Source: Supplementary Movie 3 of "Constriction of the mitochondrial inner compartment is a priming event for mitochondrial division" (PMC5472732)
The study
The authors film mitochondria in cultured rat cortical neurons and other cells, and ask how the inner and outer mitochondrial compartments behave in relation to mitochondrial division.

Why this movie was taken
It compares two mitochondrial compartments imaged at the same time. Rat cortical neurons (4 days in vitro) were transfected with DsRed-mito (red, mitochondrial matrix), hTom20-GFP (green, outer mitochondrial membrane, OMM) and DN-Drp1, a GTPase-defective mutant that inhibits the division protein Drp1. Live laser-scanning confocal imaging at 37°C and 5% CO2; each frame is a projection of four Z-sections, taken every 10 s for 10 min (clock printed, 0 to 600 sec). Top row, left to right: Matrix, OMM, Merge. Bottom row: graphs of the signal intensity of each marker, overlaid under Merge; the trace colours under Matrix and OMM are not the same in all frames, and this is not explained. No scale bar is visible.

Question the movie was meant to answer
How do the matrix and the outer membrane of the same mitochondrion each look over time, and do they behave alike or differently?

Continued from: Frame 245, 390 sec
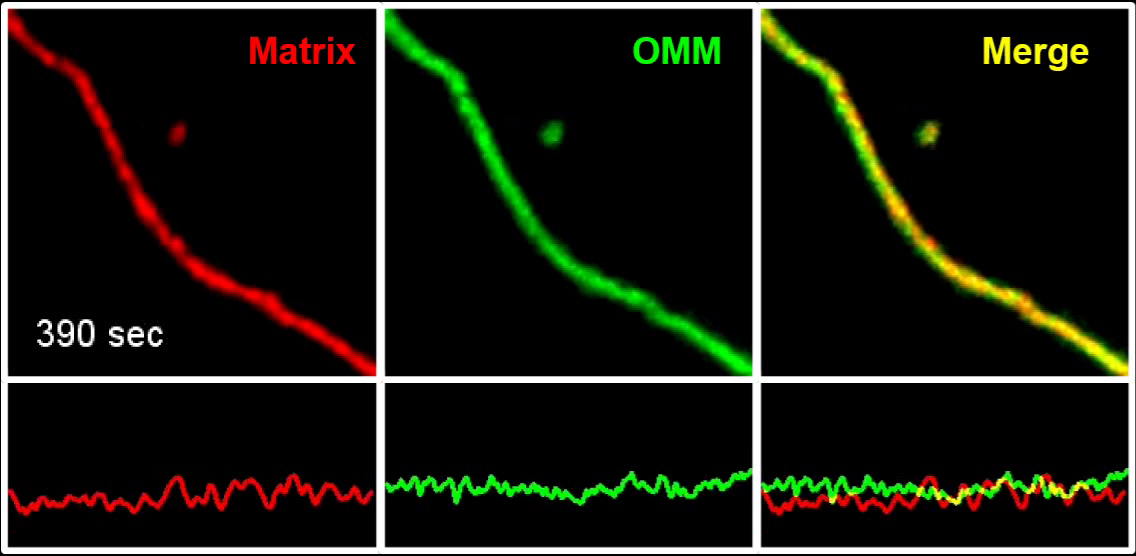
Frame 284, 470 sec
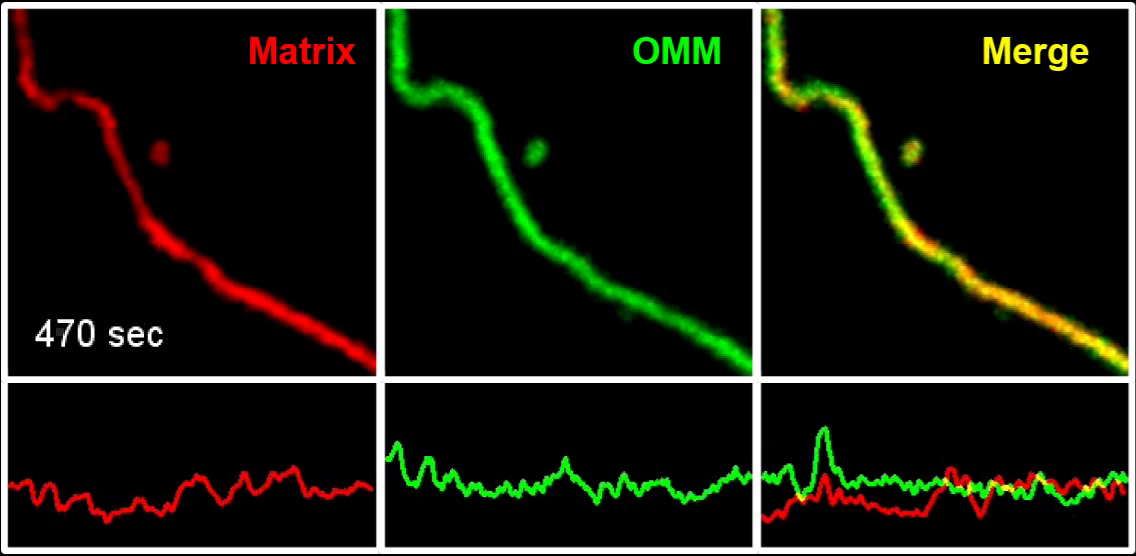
The mitochondrion buckles strongly as a whole, yet its inner compartment does not enter a second beading episode. The kink in the matrix-poorer arm relaxes by 400 sec, sharpens again from 440 sec and by 470 sec has become a tight S-shaped fold. The tubule visible between the two edges of view grows longer by about 6% from 450 to 460 sec, so extra tubule is probably pushed into view and buckles. Matrix and outer membrane follow it together, so the force acts on the whole tubule, probably through the cytoskeleton or the neurite.

The inner compartment narrows locally at 440 sec, when DsRed-mito drops to about half just before the main bend while hTom20-GFP stays level; matrix partly refills there by 450 sec. This is the stretch that narrowed several times before.

By 470 sec the matrix is weak along the folded arm, with a further narrow trough within the fold where hTom20-GFP stays level, and it rises steeply at the main bend. hTom20-GFP remains continuous. The merged profile peaks near the fold, but outer membrane along the tubule itself is no brighter there, so the peak probably comes from how the profile crosses the fold, not from crowding of outer membrane.

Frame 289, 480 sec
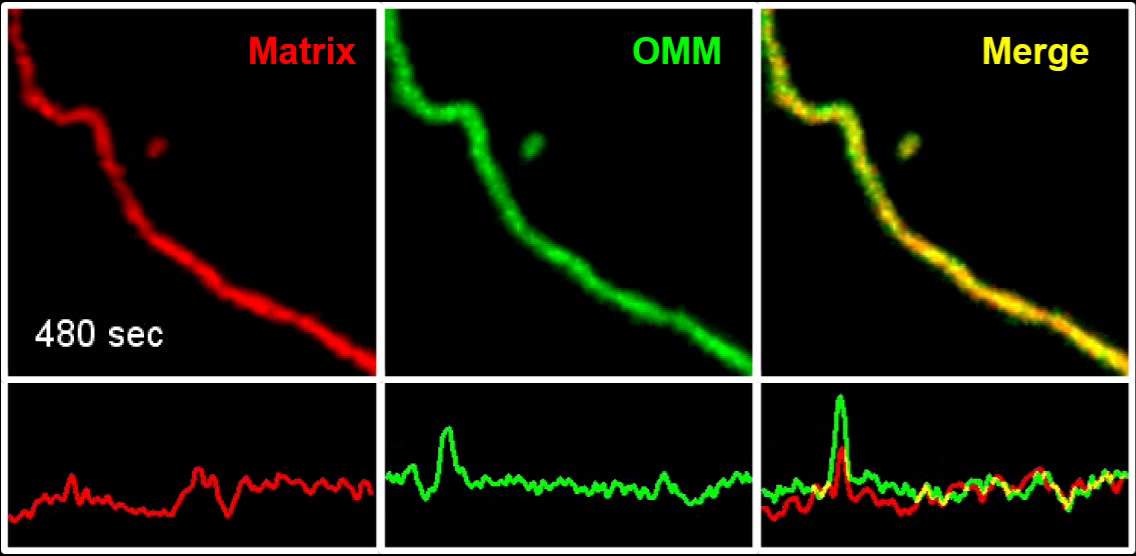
The inner compartment evens out again within 10 sec, and no beading follows the tight fold. At 470 sec DsRed-mito also had a narrow trough between two brighter segments just beyond the main bend, where hTom20-GFP stayed level. By 480 sec the trough has filled and the matrix step at the bend is smaller, though not gone. This fits another local, reversible narrowing of the inner membrane, though uneven matrix could look similar. The matrix-poorer arm remains slightly weaker and patchy past the fold, inside a continuous outer membrane.

The whole mitochondrion shifts and its fold sharpens at one corner, with both compartments moving together. The merged profile's peak at the fold grows and now includes matrix clearly, but both markers are close to their usual level along the tubule there, so the profile is probably crossing two stretches of the fold. Farther along the matrix-richer arm both markers dip together, probably whole-tubule thinning or tilt.

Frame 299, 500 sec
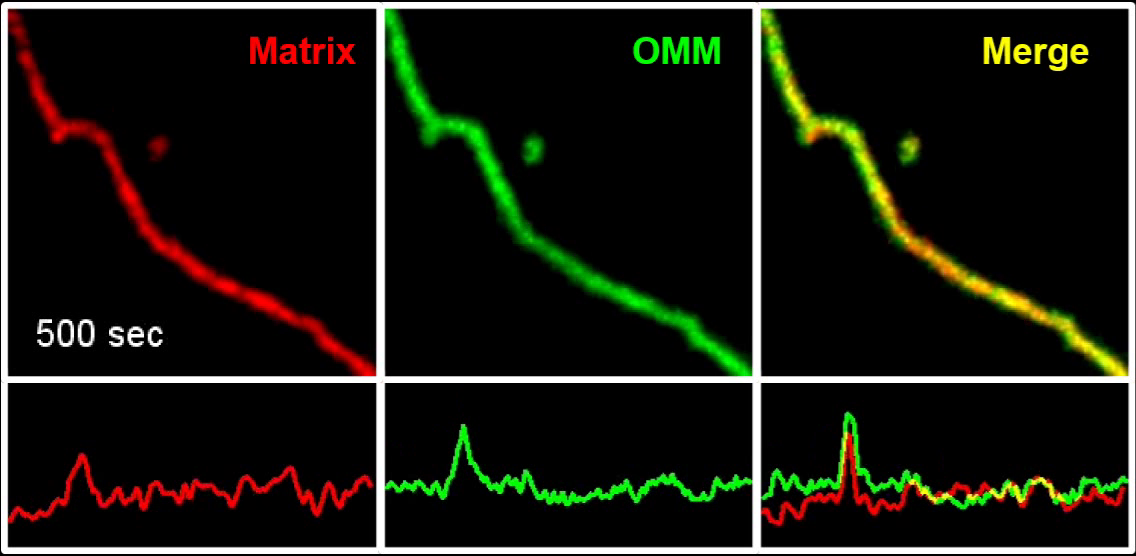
The mitochondrion's fold tightens until a short spur juts from its corner, then partly opens, while the inner compartment stays free of beads. At 490 sec the spur is a single tapering process about as long as one to two tubule widths. hTom20-GFP runs its full length, whereas DsRed-mito is much dimmer in it and stops short of the tip. By 500 sec the spur has shrunk to a knob filled with both markers, and the arm beyond it has straightened. A doubled-over loop should carry full matrix and about twice the outer membrane, so a side branch pulled from the corner, outer membrane leading, now seems more likely; motion between scans could also blur the two markers apart. In other cells the motor KIF5B pulls such dynamic tubules from mitochondria (PMC7478960), but no motor is labelled here.

In the merged profile, matrix and outer membrane share a peak at the corner, where spur and tubule meet. Elsewhere DsRed-mito shows only shallow unevenness, with no row of beads, so even this extreme bending has not triggered a second constriction. Just past the main bend, hTom20-GFP weakens somewhat while matrix persists, the reverse of inner constriction and perhaps only uneven labelling or focus. A new small kink near the far end of the matrix-richer arm also involves both compartments.

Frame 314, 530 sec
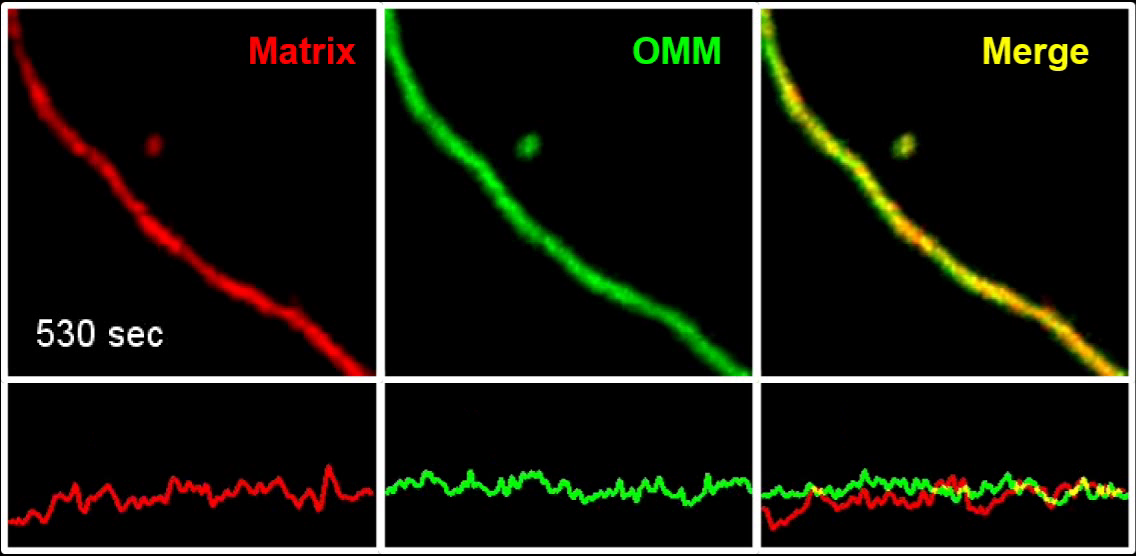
The mitochondrion unfolds as a whole, and its inner compartment stays continuous throughout. By 510 sec the knob at the fold is gone and the peak shared by both markers has vanished from the merged profile; by 520 sec the old zigzag is nearly straight, and by 530 sec only gentle curves remain. The tubule visible between the edges of view also returns to its length before the fold, so the excess has probably been drawn back out. Absorption of the knob fits a retracting side branch, though a small loop opening out would look similar. Compression through the cytoskeleton or neurite has probably eased.

Near the far end of the formerly folded arm, DsRed-mito falls to about 40% of the outer-membrane level from 510 to 530 sec, roughly half its ratio in the rest of that arm, while hTom20-GFP remains continuous. The inner compartment is probably narrowed there for at least 20 sec. In the other arm a small matrix peak at 520 sec has no matching hTom20-GFP peak and is gone by 530 sec, brief local unevenness at most. No row of beads has formed during the folding or up to 530 sec, and nothing here shows division.

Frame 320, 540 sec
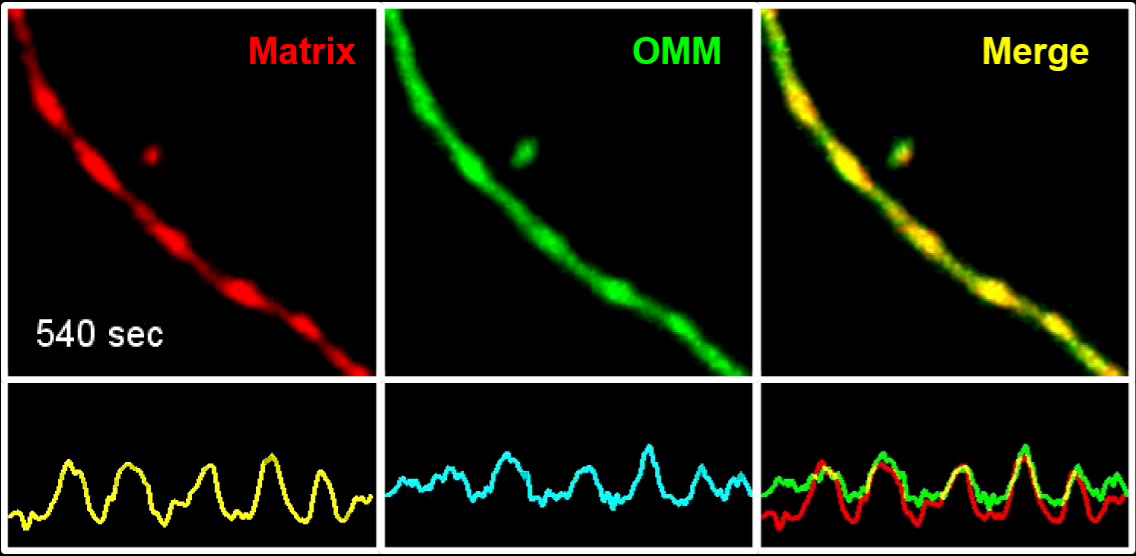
The inner compartment enters a second beading episode, more than 500 sec after the first. Within 10 sec DsRed-mito gathers from a fairly even column into about five beads joined by thin matrix threads, and its peaks rise as its troughs fall, again suggesting matrix squeezed from narrowing segments into bulges rather than proven inner-membrane scission.

This time the outer membrane takes part. hTom20-GFP rises by about 30 to 70% at all five beads and falls some 15 to 30% below its resting level between most of them, where matrix falls by half or more. For the same change in matrix, the outer membrane responds about two and a half times as strongly as at 20 sec. Swollen matrix could push the sleeve outward at the beads, but falling below rest between them means the sleeve itself narrows, as in pearling of the whole tubule under membrane tension. Probably both membranes are now coupled, with the inner one still narrowing more. The sleeve remains continuous, without division.

Beading follows straightening closely, so mechanical release could contribute, but the tubule was at least as straight at earlier times without beading. An ion flux remains possible and unmeasured.

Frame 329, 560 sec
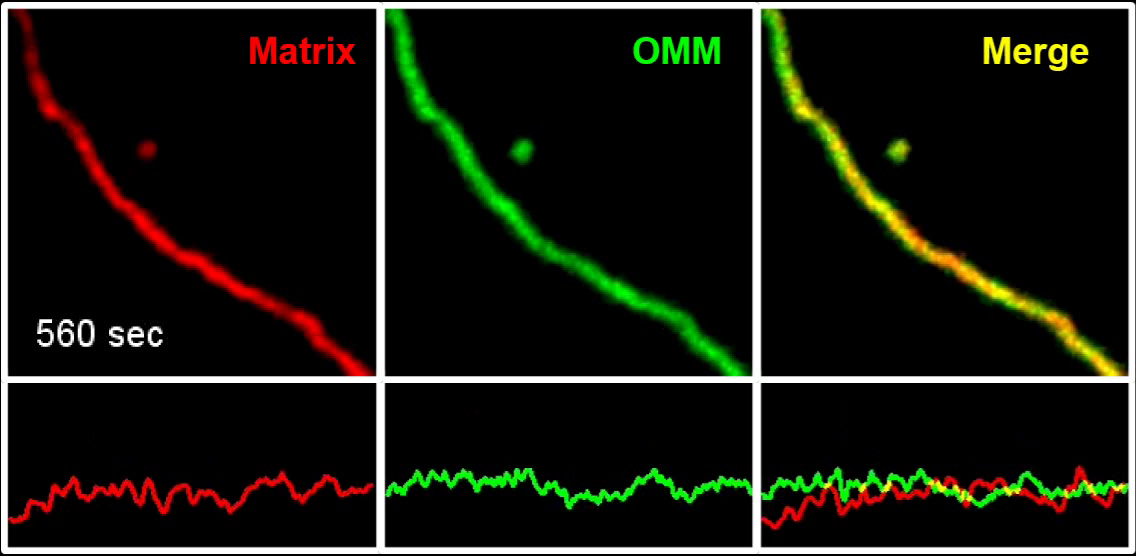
The inner compartment relaxes from its second beading episode as fast as it entered it. By 550 sec all five beads are gone and DsRed-mito again forms a continuous column, so the beaded state was seen at only one time point and lasted less than 20 sec. The deep matrix troughs have refilled, which again argues for reversible constriction with open necks, although very rapid inner-membrane refusion cannot be excluded. The outer membrane returns to a nearly even sleeve in the same 10 sec, its crests falling and its narrowed stretches refilling, so both membranes recover together.

The mitochondrion also slackens: it was a little straighter while beaded, and has small kinks near both ends by 550 sec, which both compartments follow. Falling tension may therefore accompany recovery, but it could be a cause or a consequence, and ion efflux remains untested.

At 560 sec the matrix stays continuous but shallowly uneven, and is again weak toward the far end of the formerly folded arm, inside an unbroken outer membrane. This episode also ends without division.

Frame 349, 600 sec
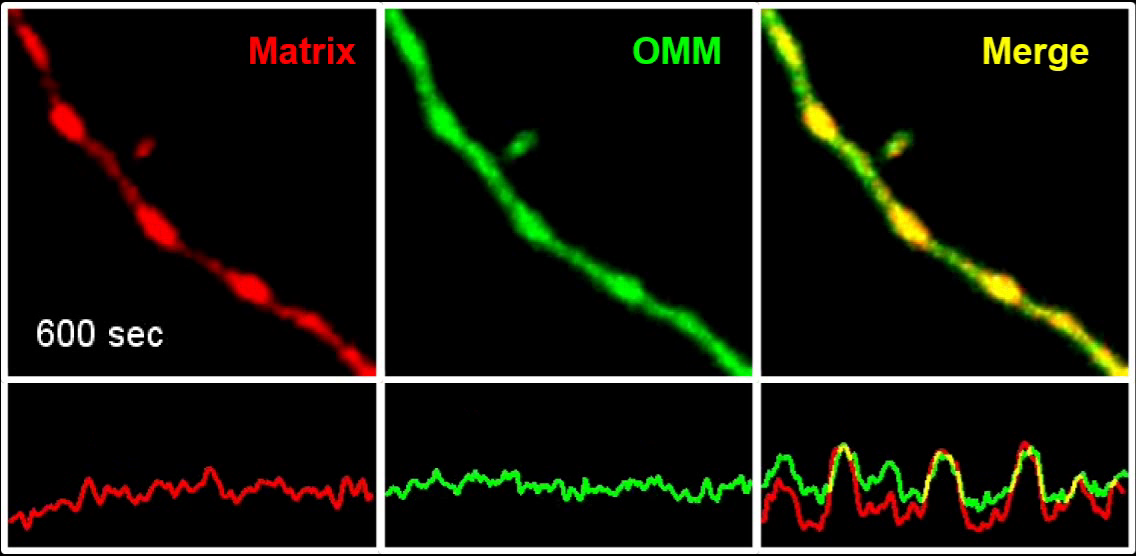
The inner compartment constricts a third time, about 60 sec after the second episode. DsRed-mito stays a continuous column through 590 sec; a dip near the main bend at 570 sec was shared with hTom20-GFP, so it was probably whole-tubule thinning. By 600 sec matrix has gathered into three large beads and smaller swellings toward both ends.

hTom20-GFP rises by about 40 to 75% at the beads and falls 10 to 20% below its resting level between most of them, while matrix falls by about half or more. This repeats the 540 sec pattern: both membranes bead together, and the inner one narrows more. Whole-tubule pearling with stronger inner constriction fits this; matrix swelling may add to the bulges. The kinks soften again as beads form, so tension could contribute.

The short mitochondrion lies within one tubule width again, and a faint hTom20-GFP strand without matrix joins it to the tubule between the first two large beads, resembling the strand at 270 to 300 sec.

Faint matrix threads persist and the outer membrane is unbroken, so division is not shown. Recovery from this episode lies beyond the movie. Repeated beading despite DN-Drp1 suggests that inner constriction does not need normal Drp1 activity, though residual activity and the ion-flux trigger remain untested.

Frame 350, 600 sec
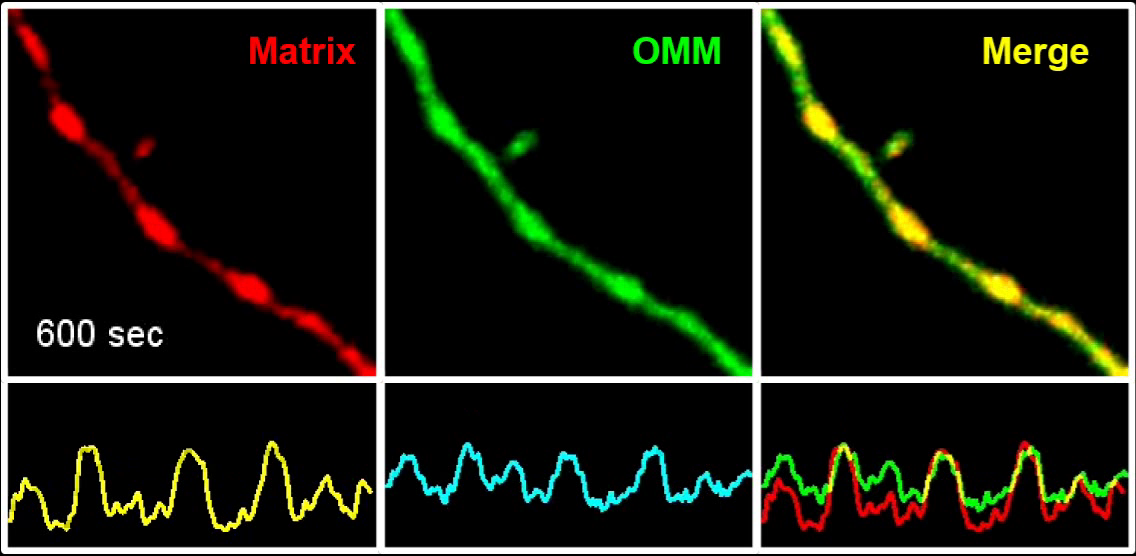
The mitochondrion does not change here: the clock stays at 600 sec and the images are the same, with only the single-marker traces catching up. They confirm the third constriction: DsRed-mito forms three tall peaks separated by deep troughs, while hTom20-GFP peaks at the same beads but keeps a higher floor between them. Both compartments bead together, but the inner one narrows more.

Between the first two large beads, hTom20-GFP has a further peak where matrix stays low. Outer membrane is close to its resting level there while the stretches on either side are narrowed, so it marks a place where the sleeve stays wide around a constricted inner tube. The peak lies in the core of the tubule, so stray light from the short mitochondrion is unlikely to explain it. It does lie where the faint strand from the short mitochondrion meets the tubule, so a contact may hold the outer membrane open there, though this is a guess.

Over the whole movie, the matrix beaded three times inside an outer membrane that never visibly broke; it recovered twice, and the third episode was still under way at the end. The sleeve changed little in the first episode and beaded along in the other two. The trigger, probably ionic or mechanical, remains unmeasured.

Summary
A mitochondrion encloses its matrix within an inner membrane, wrapped by an outer membrane that Drp1 normally constricts from outside. With DN-Drp1 present, this neuron holds one long tubule that runs out of view at both ends. By 20 sec its matrix gathers into seven beads while the outer membrane changes little; by 30 to 40 sec the matrix refills. No row of beads then forms until 540 sec. One arm stays matrix-poorer for most of the movie, with a fairly sharp boundary near the bend, and just on its poor side matrix repeatedly falls to about half or less of its surroundings (110, 190, 250, 310, 330, 360, 440 sec) while the outer membrane stays nearly level. The whole tubule bends, folds at 460 to 500 sec and straightens by 530 sec, both compartments together; at 490 sec it puts out a short, matrix-poor spur. Matrix beads again at 540 sec, recovers by 550 sec, and beads a third time at 600 sec, when the movie ends. In these later episodes the outer membrane swells at the beads and narrows moderately between most of them. Matrix threads persist, and no division is seen.

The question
The compartments share path and movement but differ during constriction. At 20 sec matrix beads inside an outer membrane that rises only modestly at the beads, the clearest difference. At 540 and 600 sec both bead, with the outer membrane responding about two and a half times as strongly per change in matrix, yet matrix still falls much lower between beads. At rest the outer membrane is about even while matrix is stepped and sometimes notched. The movie answers clearly that the matrix can constrict repeatedly and reversibly while the outer membrane stays continuous, and that the outer membrane sometimes joins in. It answers only partly whether the inner membrane is cut, because that membrane is not labelled and very narrow gaps are hard to resolve. In a companion movie of the same study, matrix also beads transiently in a neuron without DN-Drp1, before division, so beading is not created by the mutant; neither movie alone proves Drp1 independence.

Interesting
First, the outer membrane joins in at 540 and 600 sec but hardly at 20 sec. Matrix peaks were at least as bright at 20 sec, so fuller beads do not explain it; stronger coupling or whole-tubule tension might. I am confident of the difference, not the cause. In a companion DN-Drp1 movie, many small matrix beads become fewer, larger ones within about 10 sec, so at 10 sec intervals the episodes may have been caught at different stages. Faster super-resolution imaging of both membranes could decide.

Second, the trigger is unmeasured. The tubule straightens slightly as it beads at 540 and 600 sec, but it was straighter at 310 sec without beading, so tension alone is not sufficient. In other cells calcium influx beads mitochondria within seconds without the division machinery (PMC13627768), and laser exposure reversibly beads Drp1-depleted fibroblasts stained with red dyes (PMC11853634), although other cell types there did not bead. Imaging matrix calcium and membrane potential, at varied light dose and with mechanical pulling, would help separate these.

Third, the recurring notch beside a lasting matrix step suggests a local landmark that favours inner constriction or slows matrix mixing, perhaps an organelle contact or cristae arrangement. Confidence is low to moderate; photobleaching matrix on one side, and correlative electron tomography, could test it. At 270, 280, 300 and 600 sec a faint outer-membrane strand without matrix reaches the short mitochondrion; tether, passing contact or attempted fusion cannot be told apart.

